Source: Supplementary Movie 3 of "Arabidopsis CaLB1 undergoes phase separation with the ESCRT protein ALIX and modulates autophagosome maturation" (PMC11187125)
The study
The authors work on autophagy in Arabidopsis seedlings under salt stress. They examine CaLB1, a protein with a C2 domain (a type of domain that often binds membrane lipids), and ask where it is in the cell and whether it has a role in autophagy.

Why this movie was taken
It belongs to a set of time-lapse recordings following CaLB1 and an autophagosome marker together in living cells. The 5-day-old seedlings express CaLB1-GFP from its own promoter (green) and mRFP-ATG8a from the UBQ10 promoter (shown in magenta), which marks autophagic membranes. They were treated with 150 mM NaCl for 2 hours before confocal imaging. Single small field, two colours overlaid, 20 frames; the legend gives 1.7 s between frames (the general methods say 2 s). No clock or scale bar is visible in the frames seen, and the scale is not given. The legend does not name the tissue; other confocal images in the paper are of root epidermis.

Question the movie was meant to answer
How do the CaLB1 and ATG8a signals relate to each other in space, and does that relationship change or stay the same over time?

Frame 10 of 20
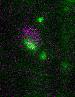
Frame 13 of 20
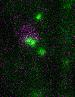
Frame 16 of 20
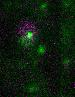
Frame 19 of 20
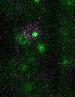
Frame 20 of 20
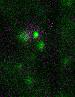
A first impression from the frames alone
The two CaLB1 foci seem to revolve around each other in one direction. Seen: the line from the dimmer to the brighter focus changes direction progressively. In frame 12 the bright focus is up and left of the dim one; in frame 14 it is directly above; in frames 15-17 it is up and right; by frames 18-20 it is nearly level, to the right. By eye this is a clockwise turn of well over 90 degrees in about 14 s, with the two ending farther apart than in frame 12. The notes treated the inward move, the lag and the sideways shift as separate events; one turn would link them. Inference: the whole body could be rolling under the optical plane, or the foci could be moving round a fluid autophagic surface or rim. Rolling would account for the CaLB1 focus moving inward without ATG8a opening into a ring. Caveat: the foci merge optically in frame 13, so identity across it is assumed from brightness. If the bright focus of frame 12 is not that of frame 14, the turn shrinks to that seen in frames 14-20.

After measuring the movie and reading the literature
Two CaLB1 spots trade sides, not proven revolving
On one autophagic body in a salt-stressed Arabidopsis seedling, two spots of the protein CaLB1 appear to change places over about 15 seconds, and the line joining them swings by about 140 degrees, but two spots simply passing each other give the same swing as a true rotation.

The test that would separate rolling from sliding, volume imaging with a mark on the body, cannot be run on this single-plane movie. What follows concerns one body and one event; 0 of 2 other movies show a clear one-way turn.

CaLB1 forms small spots on ATG8a-marked autophagic bodies. The first reader saw two spots turn clockwise round each other. The change of direction is in the pixels. In frames 11-20 the line from the diffuse to the compact spot goes from 149 to 11 degrees, a net swing of 138 degrees in 15.3 s, with fitting errors of 1-7 degrees. The trend survives refitting without assumed identities and with red bleed removed. It is uneven: about 80% falls between frames 13 and 15, with two reversals of 17-18 degrees. From frame 14 the second signal is a diffuse patch, not a focus, while the first sharpens.

Revolution does not follow. The signals trade sides relative to the body. A fitted straight pass without rotation reproduces the swing (148 falling to 16 degrees), the close approach and the later widening. It beats constant turning (BIC 27 v 43) and forecasts the last four frames better (error 2.7 v 5.0 px). A rigid pair turning in three dimensions fits equally closely, but with more parameters, a forecast error of 9.6 px and a length at the limit allowed. A random walk of equal step size gives this net swing in 6.6% of runs, and swing plus trend in 1.7%; randomly signed steps give 12%.

Several results count against certainty. Keeping identity across frame 13 is favoured only 21 to 37 squared pixels; a swap would leave a 74-degree turn and make the straight pass fit badly. The straight pass does not explain why one signal blurs as the other sharpens, which rolling would. The body's fast travel also ends as the swing occurs. Rolling therefore stays possible, at about one in six to one in five.

In Movie 1 a single spot shifts about 90 degrees round its body, then partly returns. In Movie 2 a doublet reorients with unclear sense. Repositioning of CaLB1 spots is thus seen in the three movies; persistent direction is not.

The paper reports one to three foci per body and their appearance or loss, and shows what matches frame 9 in Fig. 5g, without describing relative motion. Its authors note that the confocal plane can hide foci. Endosome rotation is known from dedicated probes; the searches found no such report for autophagosome foci. Seen: an exchange of sides on one body. Untested: its cause.

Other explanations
1. The body rolls (about 20%). FOR: opposite drifts; body-frame sphere fit at 12 deg/frame, R 8.8 px, rms 1.23 px; A sharpens as B blurs, as if at different depths; the body's fast travel ends by frame 14 (5.3 px step at 13->14, 0.4-1.7 px later), about when the fast part of the swing occurs; the rigid 3D pair fits the A-B vector as closely as a straight pass. AGAINST: BIC 46 v 38 for independent drifts in the body frame, 32.6 v 27.2 on the A-B vector, failed forecast; a rigid pair at least 12 px long needs about 10 px of depth difference at frames 13-14, yet both are fairly sharp in 13. Not excluded.

2. Focus or identity (about 20%): the focus of 11-12 is not that of 14-20, or the diffuse patch is another object coming into view. FOR: A and B overlap at 13, B has the higher peak in 13 and A in 14, swap cost only 1.7x, B changes character at once, a third component improves several fits. AGAINST: integrals continue across 13->14 (A 5.1k->4.6k, B 9.8k->9.9k), though overlapping fits are correlated.

3. In-plane rigid rotation. Rejected: rms 2.11 px, BIC 78; separation changes 4.7-12.3 px.

4. Noise, bleed or compression as the source of the angle trend. Rejected: errors 1-7 deg; bleed subtraction changes little.

5. The two merge into one. Disfavoured: the compact focus later carries about 5k, not 15k.

6. Shared flow. C, A and B all shift upward between frames 11 and 20 (10.9, 4.7, 6.8 px) while the body does not. This cancels in the A-B vector and cannot make the turn, but it means the foci do not simply ride with the body.

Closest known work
Nearest opened: PMC11187125 (source). Same foci, same movie; multiplicity and association/dissociation. New here only: a measured exchange of sides by two foci on one body.
PMC11304332 (opened at passages). Endosomes in living cells show abrupt 3D rotation in both pause and run phases, measured with an internal gold nanorod. Same: organelle rotation as a class of event, and the need for an anisotropic mark. Differs: endosomes, not autophagosomes or plants, no surface foci.
PMC5638882 (opened at passages). Nanorod cargo rotation in and out of plane, separated from z movement by a dedicated method. Different object.
PMC10063618 (opened at passages). Plant ESCRT protein FREE1 in autophagosome closure with live ATG8e imaging; the passages read report no moving foci or rotation.
PMC9512794 (not opened, abstract opening). Phagosome rotation and translation.
PMC5115753 (not opened). Mobile VMP1 puncta on ER beside organelles.
In 10 searches of titles and abstracts no paper on revolving foci on autophagosomes appeared; this does not show that none exists.

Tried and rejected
In-plane rigid rotation: poor. Rolling sphere and rigid 3D pair: not excluded, not better. Constant turning with changing separation: worse. Free and bleed-subtracted fits (a check failed on a starting-value error, a check completed): trend survived. Swapped identity: less likely, removes the long turn. Control pairs A-C and B-C: -25 and +14 deg over frames 10-20. Movie 2 doublet as a repeat: ambiguous. An earlier thought that C stays still was wrong: the body passes it by about frame 11, then C drifts 11 px upward.

